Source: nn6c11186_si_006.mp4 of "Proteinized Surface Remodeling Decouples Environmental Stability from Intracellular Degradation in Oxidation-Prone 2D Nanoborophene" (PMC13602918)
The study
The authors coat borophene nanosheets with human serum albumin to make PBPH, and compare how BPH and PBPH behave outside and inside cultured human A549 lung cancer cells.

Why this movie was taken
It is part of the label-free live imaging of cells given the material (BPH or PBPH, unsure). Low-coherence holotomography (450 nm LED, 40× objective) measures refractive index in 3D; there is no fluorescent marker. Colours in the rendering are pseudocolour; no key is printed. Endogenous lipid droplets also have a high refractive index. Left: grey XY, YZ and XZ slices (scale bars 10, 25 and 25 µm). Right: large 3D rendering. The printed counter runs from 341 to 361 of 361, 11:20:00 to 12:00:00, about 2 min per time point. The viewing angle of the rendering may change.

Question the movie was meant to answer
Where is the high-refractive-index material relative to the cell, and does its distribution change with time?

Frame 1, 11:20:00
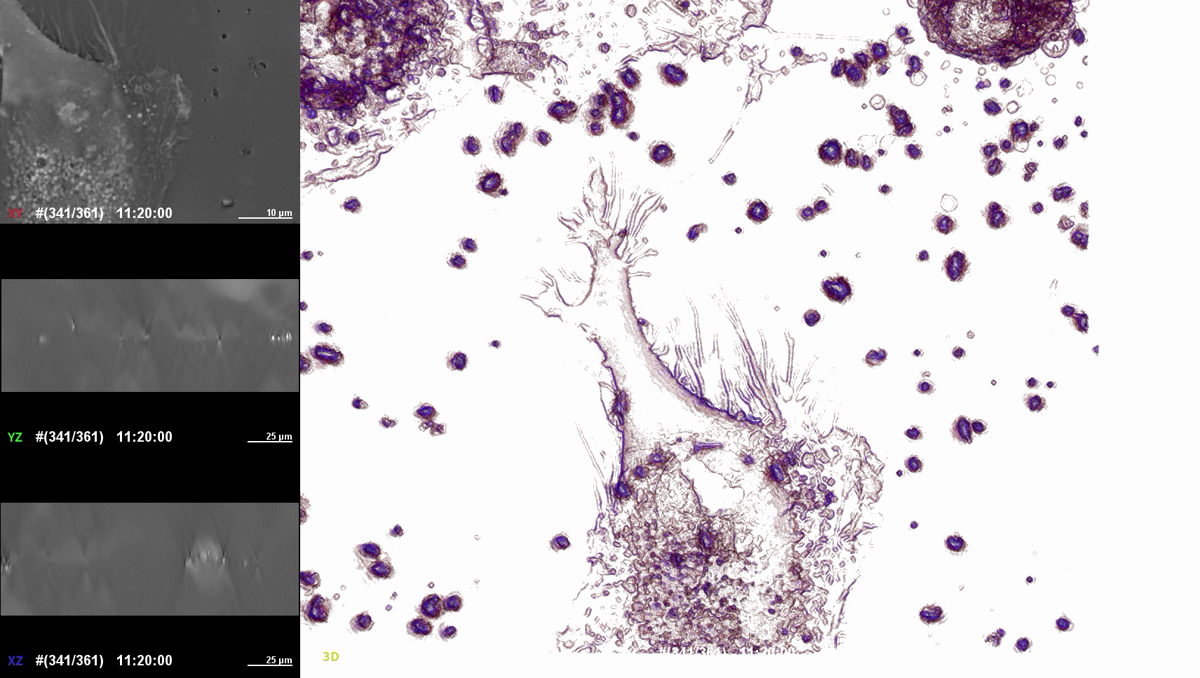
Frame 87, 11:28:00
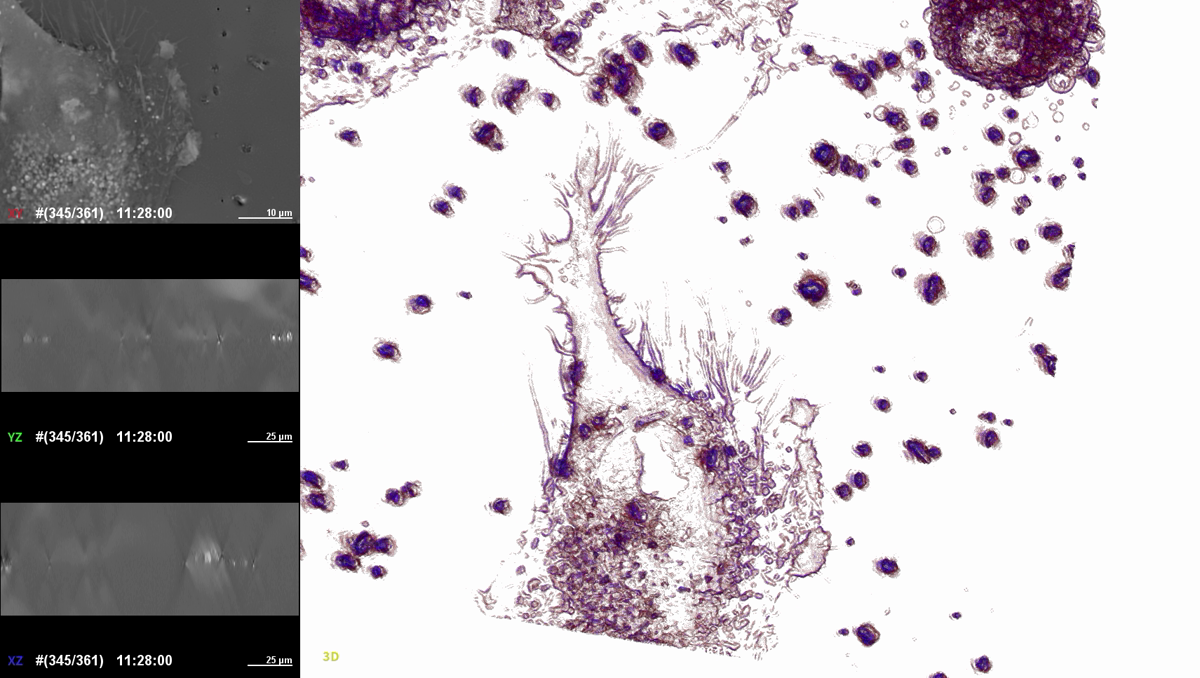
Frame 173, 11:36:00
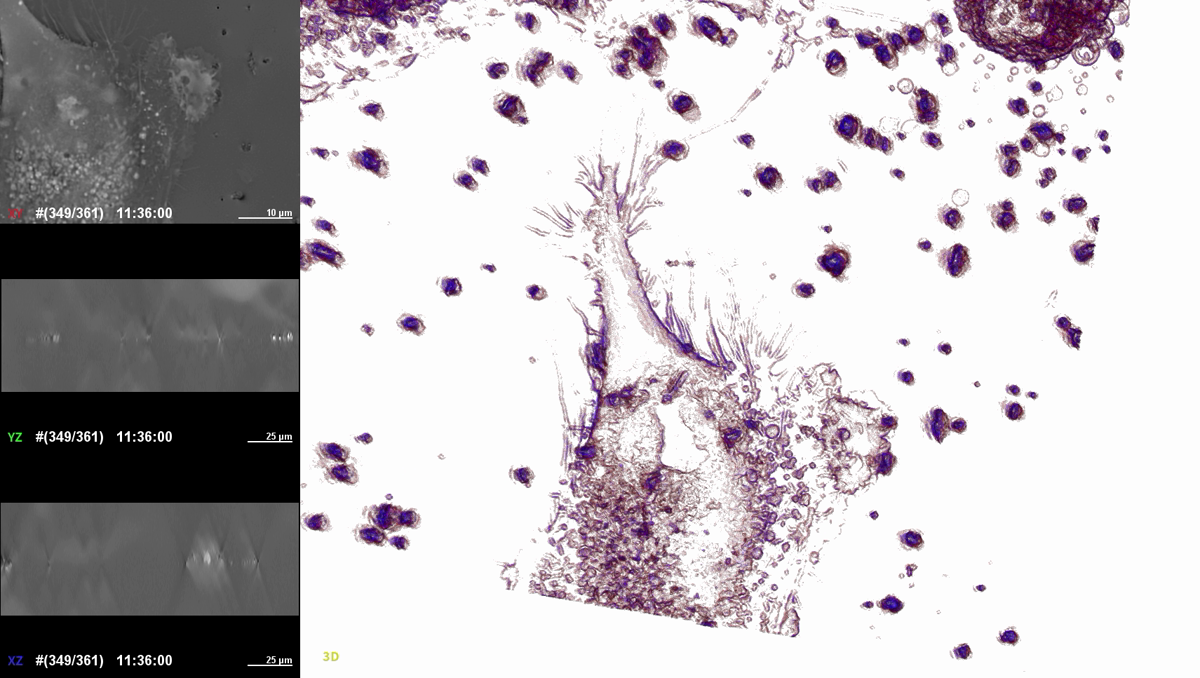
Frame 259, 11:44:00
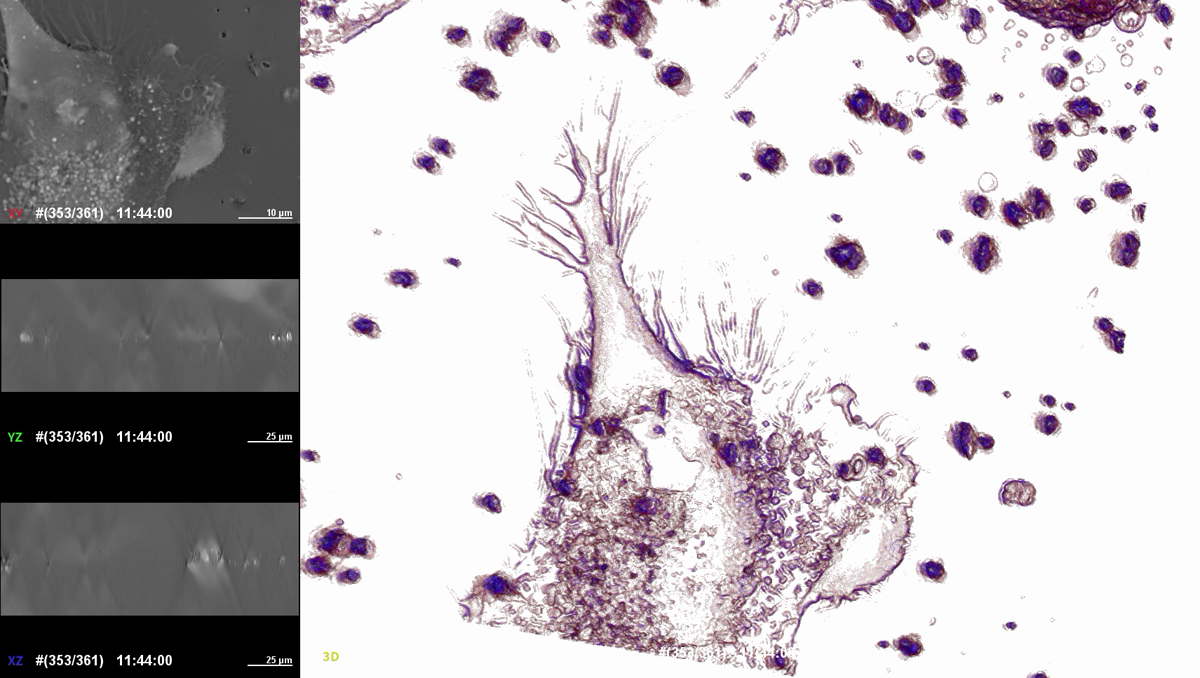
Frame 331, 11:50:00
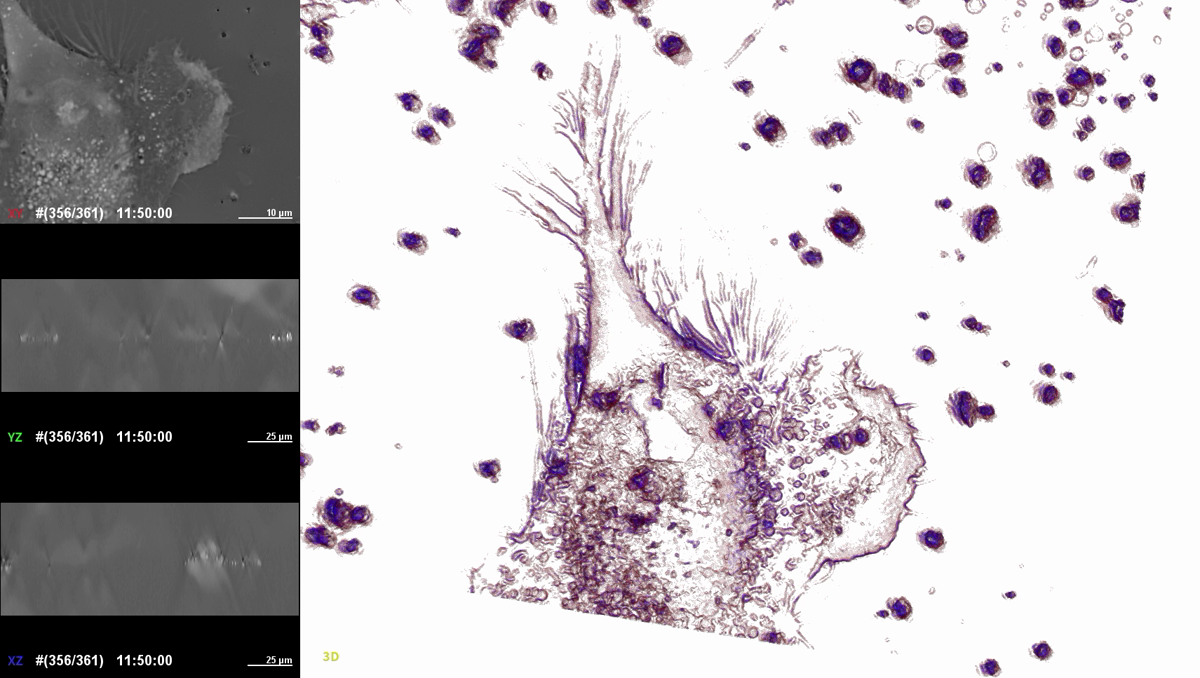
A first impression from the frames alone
A straight rod reorients for over half an hour without leaving its place. Seen: a short straight rod lies nearly crosswise at 11:20, is steep by 11:22, swings repeatedly, stays close to the arm's axis around 11:44-11:50, tilts again at 11:54 and fades by 11:58 while remaining in the same perinuclear place. Inference: a rigid object rotating but not translating suggests confinement in a vesicle or a tether at one end. A borophene sheet seen edge-on could look like a rod and fade when tilted, which would make it a strong candidate for internal material; a rigid mitochondrion or a primary cilium are alternatives. Small view changes cannot easily explain large turns relative to neighbouring granules.

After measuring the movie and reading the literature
Tiny rod pivots on top of the cell
In one cell, a single rod about 2.4 µm long swings through about 110 degrees about one nearly fixed end for most of an hour; it appears to stick out from the upper side of the cell rather than sit inside it, and what it is made of is untested.

What the material claim needs, and what could not be run: boron or Raman identification, membrane and cilium markers, raw 3D volumes and untreated cells. The rod's identity and what moves it are therefore untested. Everything below concerns one rod in one cell.

The rod is real. The main movie holds 21 volumes and the camera moves only at a few known frames. The rod is visible in 19 volumes, and fitted angles jump between successive volumes: 9, 51, 6, 42, 15, 51 degrees. Movie si_008 shows the same cell and clock as grey index slices, with the rod visible from 10:58 to 11:56. Angles agree between the two renderings (r = 0.97 at 15 points). They share one recording, so this checks the image, not repetition.

It pivots about one end. At 22 time points, scatter is smallest at -0.1 rod lengths from the lower end (95% -0.2 to 0.1), 0.90 µm at mid-rod and 1.45 µm at the far end. This supports the first reader's tether and rejects rotation about its centre.

Its place needs correcting. It looks perinuclear in projection, but it is in focus where the nucleus is not. Background at its far end is 59-73 grey, mostly 61-67, near the medium (59-60) and below the cell interior (80-101). It probably projects from the dorsal surface. Without the volume this stays an inference.

Identity is open. Added material is my best reading (about 55%). Two other rod sightings on particles in this cell, possibly one object, have similar size; the later one also changes angle and bright-dark contrast. The contrast evidence is weaker than I first thought: the rod is clearly darker than medium at only 6 of 22 time points, against 8 of 390 bright-granule detections with a dark neighbour, by measures that are not identical. Against it also stand a bent base at 11:02-11:08 and no such rod noticed in four other movies, which were only sampled. A primary cilium (about 15%) fits size and geometry. A short protrusion, vesicle cargo or a bacterium is not excluded; my filopodium control failed. At 11:58 the rod becomes a faint patch and is then gone; tilt, detachment and uptake look alike.

The passages read report punctate vesicular inclusions and no such event. Figures 8 and 9 were not available to view; the supplement lists no holotomography figure. Captions conflict on whether this cell received bare or coated borophene. The nearest opened paper tracks rotating gold nanorods on A549 membranes. What is left is a single, larger, slower, unlabelled case.

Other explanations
Primary cilium, about 15%. For: size, near-resolution width, end pivot, dorsal site ahead of the nucleus, mostly bright contrast; published cilia are several µm by 0.2 µm with basal-body motion. Against: other rods on particles in the same cell, dark dips. No marker, not excluded.
Microvillus, short filopodium or retraction stub, about 12%. For: width, end pivot. Against: no clear growth or shrinkage over about 40 min. The filopodium contrast control failed (sampled line flat), so contrast is not evidence here.
Material inside a vesicle (first reader's preferred reading), about 8%. For: perinuclear in projection. Against: pivot is at an end, not the centre; far end at near-medium background. Out-of-focus overlap is not fully excluded without the volume.
Adherent rod-shaped bacterium, about 6%. For: size and pole tether. Against: no growth or division seen over 1 h; none noticed elsewhere.
Mitochondrion, about 3%. Against: straight, outside the textured cytoplasm, sometimes darker than medium.
Artefact (view change or granules aligning by chance), about 1%: rejected by fixed camera and agreement of two renderings.

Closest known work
Nearest opened: PMC5638882 (passages). Gold nanorods on A549 membranes rotate, lose translation before rotation and are endocytosed. Same: elongated particle rotating while confined on the same cell line. Differs: nanoscale, read from DIC intensity at ms scale; here a resolved ~2.4 µm object, one end fixed, 2 min sampling, about an hour.
PMC7105448 (opened, passages): primary cilia several µm by 0.2 µm, fluctuating tip and actomyosin-driven basal body. Same geometry; identity known there, unknown here.
Abstract only: PMC8975244 (gold nanorod orientation on membranes), PMC8960877 (filopodia rotate and twist), PMC12914502 (label-free nanoparticle trafficking).
Left as new: one unlabelled, micrometre-scale, end-tethered rod in a borophene-treated cell. Seven searches found no such report, which is not proof of absence.

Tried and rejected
Camera rotation or chance alignment: rejected. Rotation about the centre: rejected, mid-rod scatter 0.90 against 0.55 µm at the end. Blue spot as tether: rejected, it separates. 'Mostly darker than medium' as a material signature: came out weaker than first thought, 6 of 22 time points. Filopodium contrast control: failed, line flat. Automatic endpoint fits in si_008: only partly accurate, so endpoints are by eye. Dating arrival: not possible. Cause of disappearance at 11:58: cannot tell.

